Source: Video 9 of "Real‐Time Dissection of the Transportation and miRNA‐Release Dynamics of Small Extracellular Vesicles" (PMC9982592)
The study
The authors label small extracellular vesicles from human oral cancer cells (CAL27) with quantum dots, add them to cultured human umbilical vein endothelial cells (HUVECs), and follow single vesicles and their cargo in living cells by spinning-disk confocal microscopy.

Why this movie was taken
It is part of a test of whether lysosome acidification matters for what happens to the cargo. The endothelial cells were treated with hydroxychloroquine (HCQ, an inhibitor of endosomal/lysosomal acidification; 100 µM in the related assays). Red: quantum dots (QD 705) on the vesicle membrane. Blue: Alexa Fluor 405-labelled miRNA (miR-126) loaded into the vesicles by electroporation. Green (pseudo-colour): lysosomes, apparently marked with mCherry-LAMP-1, a pH-independent label. Overlap of red and green looks yellow or orange; overlap of all three looks white. Single merged panel, a small enlarged region. No clock or scale bar is visible in the frames supplied; frame interval and scale are not stated for this movie.

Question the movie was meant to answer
In HCQ-treated cells, how do the vesicle membrane and miRNA signals behave relative to each other and to lysosomes over time?

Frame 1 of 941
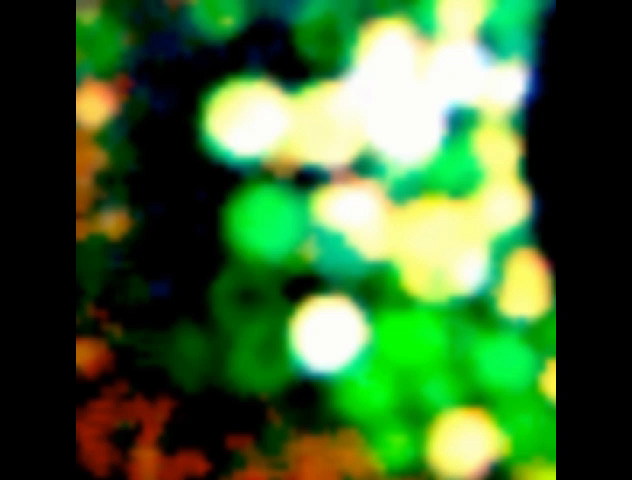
This HUVEC has taken up vesicles from CAL27 cancer cells, and most of the vesicle material in this region already sits in its lysosomes. Endothelial cells generally endocytose such vesicles and pass them through endosomes to lysosomes, where the V-ATPase pumps in protons and acid hydrolases digest the contents. Hydroxychloroquine, a weak base, becomes protonated and trapped there, which is expected to raise the pH and draw in water. The experiment asks whether miR-126 then stays with its vesicle membrane, separates from it, or leaves the lysosome.

At the start, many LAMP-1 compartments carry both the quantum-dot membrane label and miRNA, densely in a crowded cluster and in a few discrete round bodies, so delivery came before filming. Neighbouring lysosomes show LAMP-1 with little or no quantum dot, some with a slight miRNA signal, so loading is uneven. Two faint LAMP-1 bodies have dark centres, and many lysosomes are rounded, which would fit drug-induced swelling, though without a scale or untreated cell this is a guess. Away from the cluster, one rounded quantum-dot body could be a carrier in an earlier endosome or at the surface; the ragged patches around it are dim and shapeless and may only be background. The brightest bodies are saturated, so overlap there shows shared location within the resolution limit, not intact vesicles.

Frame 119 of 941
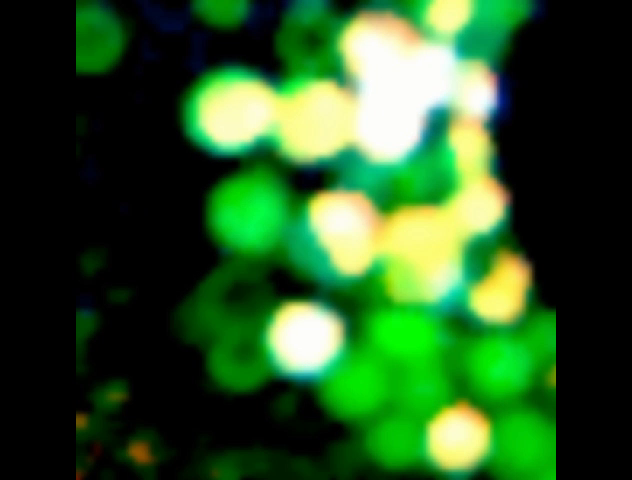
The lysosomes keep their vesicle load, while one small carrier outside them proves far more mobile. A round quantum-dot body comes in from the cell's sparser side, reaches a loaded lysosome by about frame 35, lies against it until about frame 47, then backs away and leaves by the side it came from at about frame 91. It stays a separate body throughout, so this looks like docking or a passing contact without fusion. The ragged quantum-dot patches on that side swell and shrink several-fold within a few frames, keep no stable shape, and have mostly gone by the end; they look more like weak signal flickering near the detection floor than carriers on the move. In the loaded lysosomes the quantum-dot signal is saturated, so a partial loss there could not be seen.

The large loaded lysosomes mostly jostle in place, and those in the crowded cluster separate slightly and close up again. Several faint LAMP-1 bodies now show clearer rims around dark centres, as expected for membrane LAMP-1 around an enlarged lumen, supporting swelling. The miRNA contribution weakens modestly in some lysosomes while membrane label remains. Alexa 405 bleaching could explain this, as could miRNA loss; no miRNA is seen escaping.

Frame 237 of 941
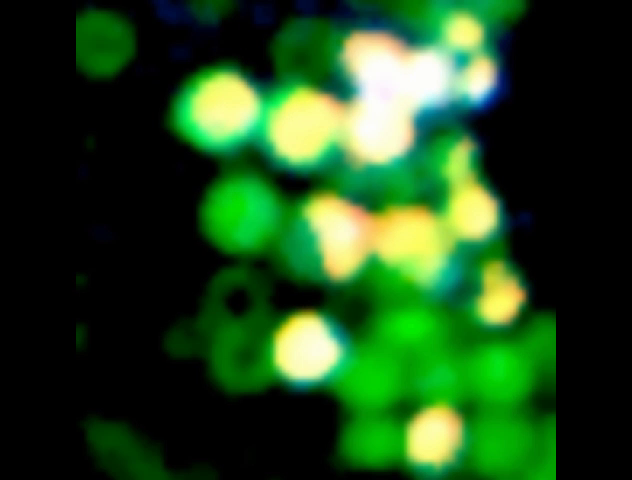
The lysosomes retain both vesicle membrane and miRNA, with no visible miRNA release. A small LAMP-1 body at the edge of the crowded cluster shuttles out and back, with quantum dots and miRNA travelling together, so the cargo and membrane share a moving organelle. A neighbour gradually loses quantum-dot signal but keeps LAMP-1, either because its contents left or because it tilted or moved out of focus.

The miRNA contribution falls further in the discrete, heavily loaded lysosome, by roughly a quarter, while membrane label stays strong. The gradual decline, with no separate miRNA spot appearing, still fits bleaching, though degradation or diffuse leakage is possible. In the cluster's core, LAMP-1 dims relative to the other two labels, showing that both still coincide there; mCherry bleaching could explain this.

On the sparser side another small quantum-dot body enters briefly at about frames 171–183 and leaves without joining a lysosome, so some carriers are still moving. The ragged patches there keep flickering at a lower level and tell us little about traffic. One LAMP-1 ring now encloses a sharper dark lumen, consistent with a swollen lysosome, although better focus could contribute.

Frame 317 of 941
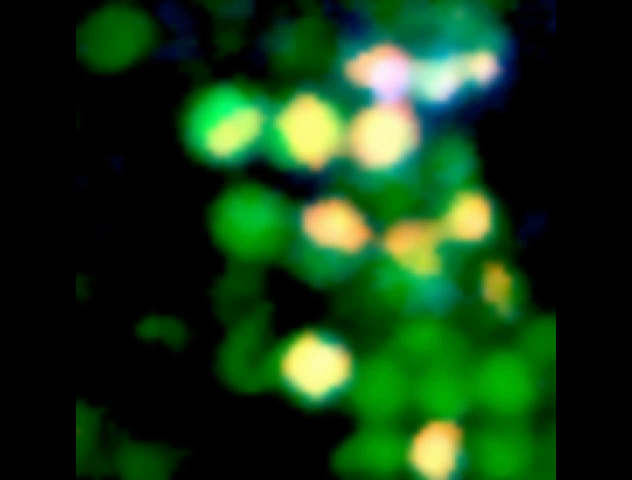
Inside individual lysosomes, the vesicle membrane material behaves like a clump loose in a larger lumen. In the outermost loaded lysosome, the quantum-dot signal shrinks from nearly filling the LAMP-1 body to a slanted patch on one side, partly refills it, then narrows again, while the lysosome stays round. The slant and the back-and-forth suggest an uneven, tumbling content, which fits a fluid-swollen lumen; but quantum-dot signal also falls in other lysosomes and only its brightest part shows, so dimming probably adds to the shrinkage. Nearer the centre, another quantum-dot mass turns from upright to nearly flat and compacts against a LAMP-1 body that carries miRNA but little membrane label. Some miRNA may therefore spread through a lumen while membrane stays clumped, though stacked organelles could look the same.

The crowded cluster dims and resolves into separate bodies, one rich in membrane and miRNA, its neighbour losing quantum-dot signal but keeping LAMP-1 and miRNA. A small loaded body beside it moves away and disappears. Small carriers on the flank also lose quantum-dot signal. Fading of the dark-centred LAMP-1 ring points to focus change, so these losses need not mean digestion. The discrete heavily loaded lysosome keeps membrane and miRNA together, and no miRNA is seen escaping.

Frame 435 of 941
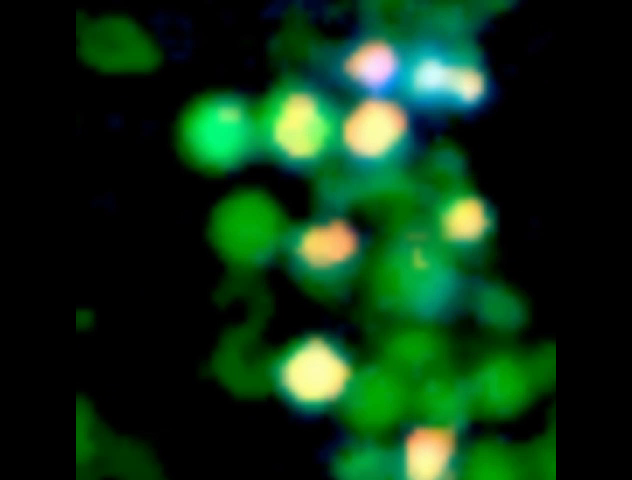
Most lysosomes that show vesicle membrane still show miR-126 with it, but the membrane signal now covers less of the miRNA-bearing lumen. In the outermost loaded lysosome, the quantum-dot patch swings upright, shrinks, vanishes, then returns as a speck near the opposite rim. While it is in view, miRNA fills the round body but is strongest where the patch lies. LAMP-1 and miRNA both dim as the patch vanishes, about when the lysosome swings against an unloaded neighbour, and recover as it swings back, so the whole organelle probably left best focus. Two lysosomes on the far flank likewise lose most membrane signal but keep LAMP-1 and some miRNA, by tilting or disassembly. The discrete heavily loaded lysosome and several others keep all three labels together.

The central membrane mass rotates, briefly broadens over the paler miRNA-bearing region and narrows again, making a shared lumen likelier than stacked organelles.

No quantum dots pass to the unloaded neighbour, so the contact looks like touching without lasting fusion. A brief diffuse haze in the miRNA channel at about frames 383–419 also covers that neighbour and then clears. No lysosome empties as it appears, so it is probably background or out-of-focus label, though it shows how hard slow leakage would be to detect.

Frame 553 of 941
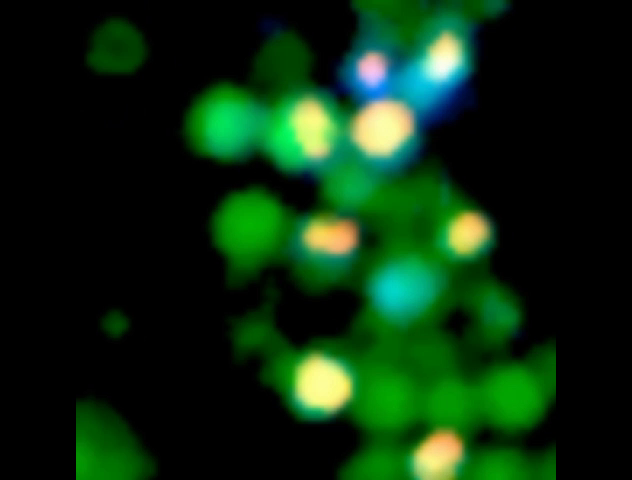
The lysosomes keep holding miRNA whether or not membrane clumps are in view. In the outermost loaded lysosome, the quantum-dot patch re-expands, thins to a strip, flickers as a speck and is gone from about frame 507. LAMP-1 falls by about a third and miRNA by about half at the same time, and both have only partly recovered by the end. Bleaching or release could not reverse, so the lysosome mainly moved out of focus. A flank lysosome that had lost its membrane signal regains and loses a speck several times, which favours a clump moving through focus over disassembly.

Near the centre, a LAMP-1 body becomes strikingly miRNA-rich with almost no quantum dot, after a ragged membrane patch beside it shifts toward a loaded lysosome and vanishes. Bleaching cannot raise miRNA signal; the body probably moved into focus, though miRNA may have concentrated there.

In the crowded cluster, a small loaded body separates clearly from its larger miRNA-rich partner, swings round it and presses against its far side. By the end, membrane lies toward that side, trailed by miRNA. The simplest reading is two touching organelles, one richer in membrane, so this need not mean that cargo separated, and it does not establish cytosolic release.

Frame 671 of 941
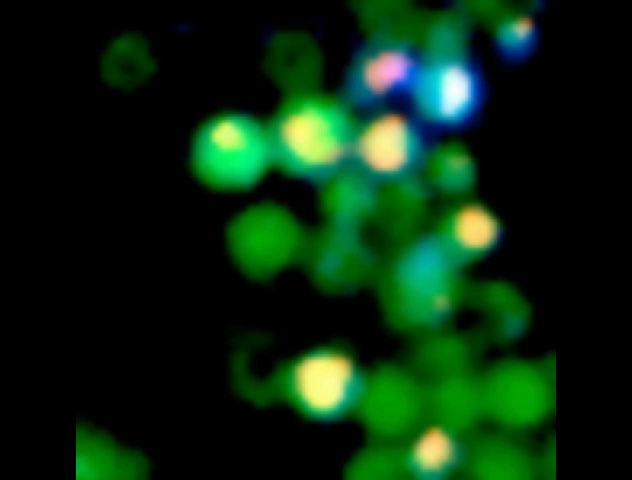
The lysosomes show their membrane clumps again, with miRNA still around them. In the outermost loaded lysosome, LAMP-1 and miRNA recover first, then the quantum-dot signal returns as a speck by about frame 600, grows into a patch on the side facing its neighbour and shifts to the opposite side. This argues against permanent disassembly there and fits a clump turning in a lysosome that has come back into focus.

In the crowded cluster, the small loaded body that lay against the miRNA-rich body swings outward, then detaches at about frame 667 and travels away, carrying quantum dots, miRNA and LAMP-1 together. The larger body keeps its own membrane patch on its brightest miRNA. Much of their earlier offset therefore came from two organelles, and vesicle cargo leaves the site as an intact package, not as free miRNA.

A narrow quantum-dot bridge between two neighbouring loaded lysosomes appears and breaks repeatedly; they stay distinct, so touching or blurred overlap is likelier than a stable tube.

The central membrane mass thins to a streak and vanishes by about frame 615, leaving weak LAMP-1 and miRNA; focus change or departure is likelier than sudden digestion. Beside the discrete loaded lysosome, a dark-centred LAMP-1 ring opens into a curved strand.

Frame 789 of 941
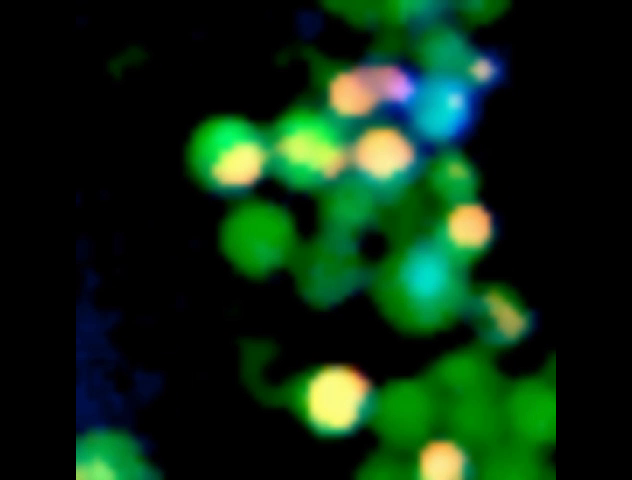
The lysosomes keep membrane and miRNA in shared, moving compartments. The small loaded body that left the crowded cluster comes back and settles beside it by about frame 740, its labels still together. In the cluster's miRNA-rich body, the membrane clump disappears by about frame 683, returns as brief specks, enlarges at about 773–783 and is a speck again at the end, while miRNA and LAMP-1 persist. The outermost lysosome's clump swings from one pole to the other, with the strongest miRNA moving with it. A membrane crescent briefly returns on the central body, favouring focus change over digestion. The large miRNA-bearing lysosome differs: its miRNA gathers into a compact focus inside a wider LAMP-1 body with hardly any membrane in view.

The neighbouring membrane mass stretches into an arc, then becomes two lobes, only one clearly miRNA-rich: fission, or a second body moving into view. The quantum-dot bridge keeps breaking and re-forming, without clear transfer.

The LAMP-1 strand that replaced the dark-centred ring bends, stretches and loses a small distal piece from view. It could be a tubule or the rim of that body seen obliquely. Diffuse miRNA-channel haze flares at about frame 767 and, from 785, at the sparser edge; no lysosome empties, so it is probably background.

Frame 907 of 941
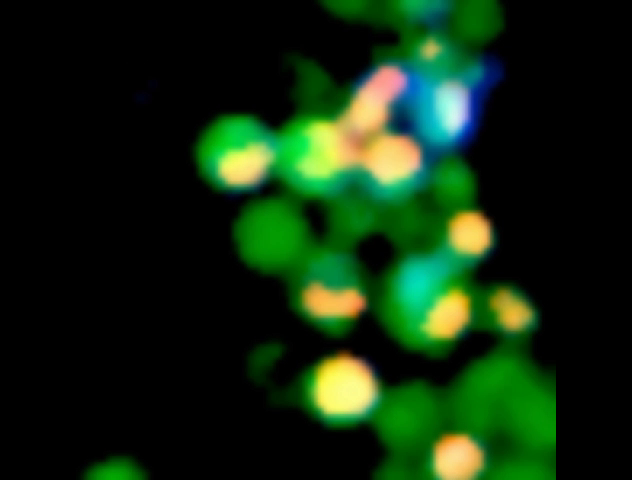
The lysosomes regain membrane clumps that had left view, and most of these clumps coincide with miRNA. The clump in the crowded cluster's miRNA-rich body grows from a speck to an elongated patch on the brightest miRNA, and in the outermost lysosome miRNA is stronger within the clump than around it. The large miRNA-bearing lysosome is the clear exception: a quantum-dot clump appears there early and stays, about half a lysosome's width from the miRNA focus and apparently within the same LAMP-1 body. The central lysosome's membrane crescent returns, vanishes, then comes back larger and pivots along one side. Such recoveries strongly favour tumbling and focus changes over digestion, and signal rising in several lysosomes together points to focus; both are consistent with impaired degradation under HCQ, but do not prove it.

The quantum-dot bridge becomes nearly continuous, and the two-lobed mass leans against it; the lysosomes still remain distinct, with no clear transfer.

The LAMP-1 strand's neck fades and returns repeatedly, as a thin link drifting through focus would. The miRNA-channel haze spreads from the sparser edge toward the discrete loaded lysosome, then vanishes by about frame 827, while that lysosome keeps its miRNA. This supports passing out-of-focus material or background over release.

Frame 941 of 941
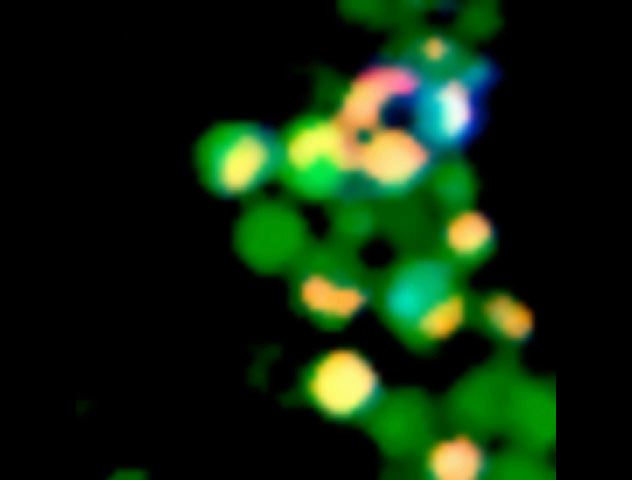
The lysosomes end the film still holding both cargo parts, and nearly all visible membrane lies in compartments that also carry miRNA. The discrete heavily loaded lysosome and several smaller ones keep both labels superimposed, as does the crowded cluster's miRNA-rich body. In the large miRNA-bearing lysosome, the quantum-dot clump swings upright against the rim, then tilts and thins, while the miRNA focus stays to its other side and never leaves the body. The outermost lysosome's clump pivots toward upright; its neighbour's moves to one half, exposing LAMP-1 in the other.

The two-lobed mass rejoins into a continuous arc, so the fission I considered now looks unlikely; its far end remains relatively miRNA-rich. A gap repeatedly opens between it and the bridged lysosomes, supporting separate, touching bodies, although the bridge persists. The LAMP-1 strand dims, and its link to the lysosome shows only intermittently, so scission cannot be claimed.

Overall, membrane and miRNA share lysosomes to the end, without visible escape. In the paper's companion film of a LAMP-1 lysosome, whose caption mentions no HCQ, the followed miRNA signal disappears while quantum dots remain. The contrast fits HCQ slowing release or degradation, but it is one film of each, and diffuse leakage remains possible.

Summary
HUVECs internalise the cancer-cell vesicles and deliver them to lysosomes. HCQ builds up there as a trapped base, which is expected to raise pH and impair hydrolases, although chloroquine left lysosomal acidity unchanged in some cell lines (PMC9701069). At frame 1, many LAMP-1 bodies already hold vesicle membrane and miR-126, while neighbours hold little, so uptake and delivery preceded filming. One small carrier touches a loaded lysosome and retreats; ragged quantum-dot patches outside lysosomes fade, but may only be background.

Loaded lysosomes jostle and touch but generally stay distinct. From about frame 237, visible membrane signal narrows into clumps that pivot, vanish and return. All three labels dim, and an unloaded lysosome also loses over 40% of its LAMP-1 signal, so shared bleaching or focus loss contributes. The outermost lysosome's clump disappears as its LAMP-1 and miRNA also dip, then all return, which favours focus change and tumbling over digestion. miRNA signal in followed loaded lysosomes falls by about a third to two thirds, fastest early, and remains detectable at frame 941. Bleaching, degradation and diffuse loss could each explain the weakening. No actual time or speed can be given without a frame interval.

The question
Largely answered for co-localisation: it is mostly stable. After frame 100, over 80% of visible membrane area, and usually 90% or more, also carries miRNA. The discrete heavily loaded lysosome and several others keep both labels throughout. The reverse is weaker: membrane covers about 70% of the miRNA area at first, about 30% at 671–789 and about 50% at the end, because clumps shrink or leave view. The clearest offset is in one large lysosome, where a clump lies beside the miRNA focus but within the same LAMP-1 body (829–941). A small loaded body leaves the crowded cluster at about 667 and returns with all labels together. No discrete miRNA escape is visible, but diffuse leakage cannot be excluded.

In the paper's companion film of a LAMP-1 lysosome (Supplemental Video 8, no HCQ mentioned in its caption), the followed miRNA signal falls by over 90% while quantum dots persist. This agrees with work in HeLa cells where bafilomycin reduced release of vesicle contents (PMC7994380). It remains one film of each, with unstated imaging settings, and fluorescence cannot prove that miR-126 is intact.

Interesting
1. Vesicle membrane forms a mobile clump in a larger miRNA-bearing lumen. miRNA is strongest at the clump in the outermost lysosome, but lies apart from it in the large one. Incomplete digestion may leave aggregated membrane or quantum dots, to which miRNA stays bound in some lysosomes. Clumping is fairly certain, its composition is not. Fast volumetric imaging, correlative electron microscopy and a second membrane label, with and without HCQ, would test this.

2. One crowded-cluster compartment carries membrane and miRNA but comparatively little LAMP-1, and alternates between an arc (by 703), two lobes (789) and an arc again (941). A bridge between the loaded lysosomes beside it breaks and re-forms repeatedly. The compartment could be a late endosome, or a lysosome docking or partly fused. Confidence is low, because relative brightness and blur can mislead. Rab7 labelling, super-resolution imaging and photoactivated content transfer would distinguish these.

3. Beside a loaded lysosome, a dark-centred LAMP-1 ring opens into a curved strand without visible cargo (about 641–677), whose link to the lysosome later comes and goes. It could be a tubule recycling membrane, or the rim of a swollen compartment leaving focus. Confidence is low for either, and scission is not shown. Volumetric imaging with tubule markers, and perturbing KIF5B or dynamin-2, would test this.

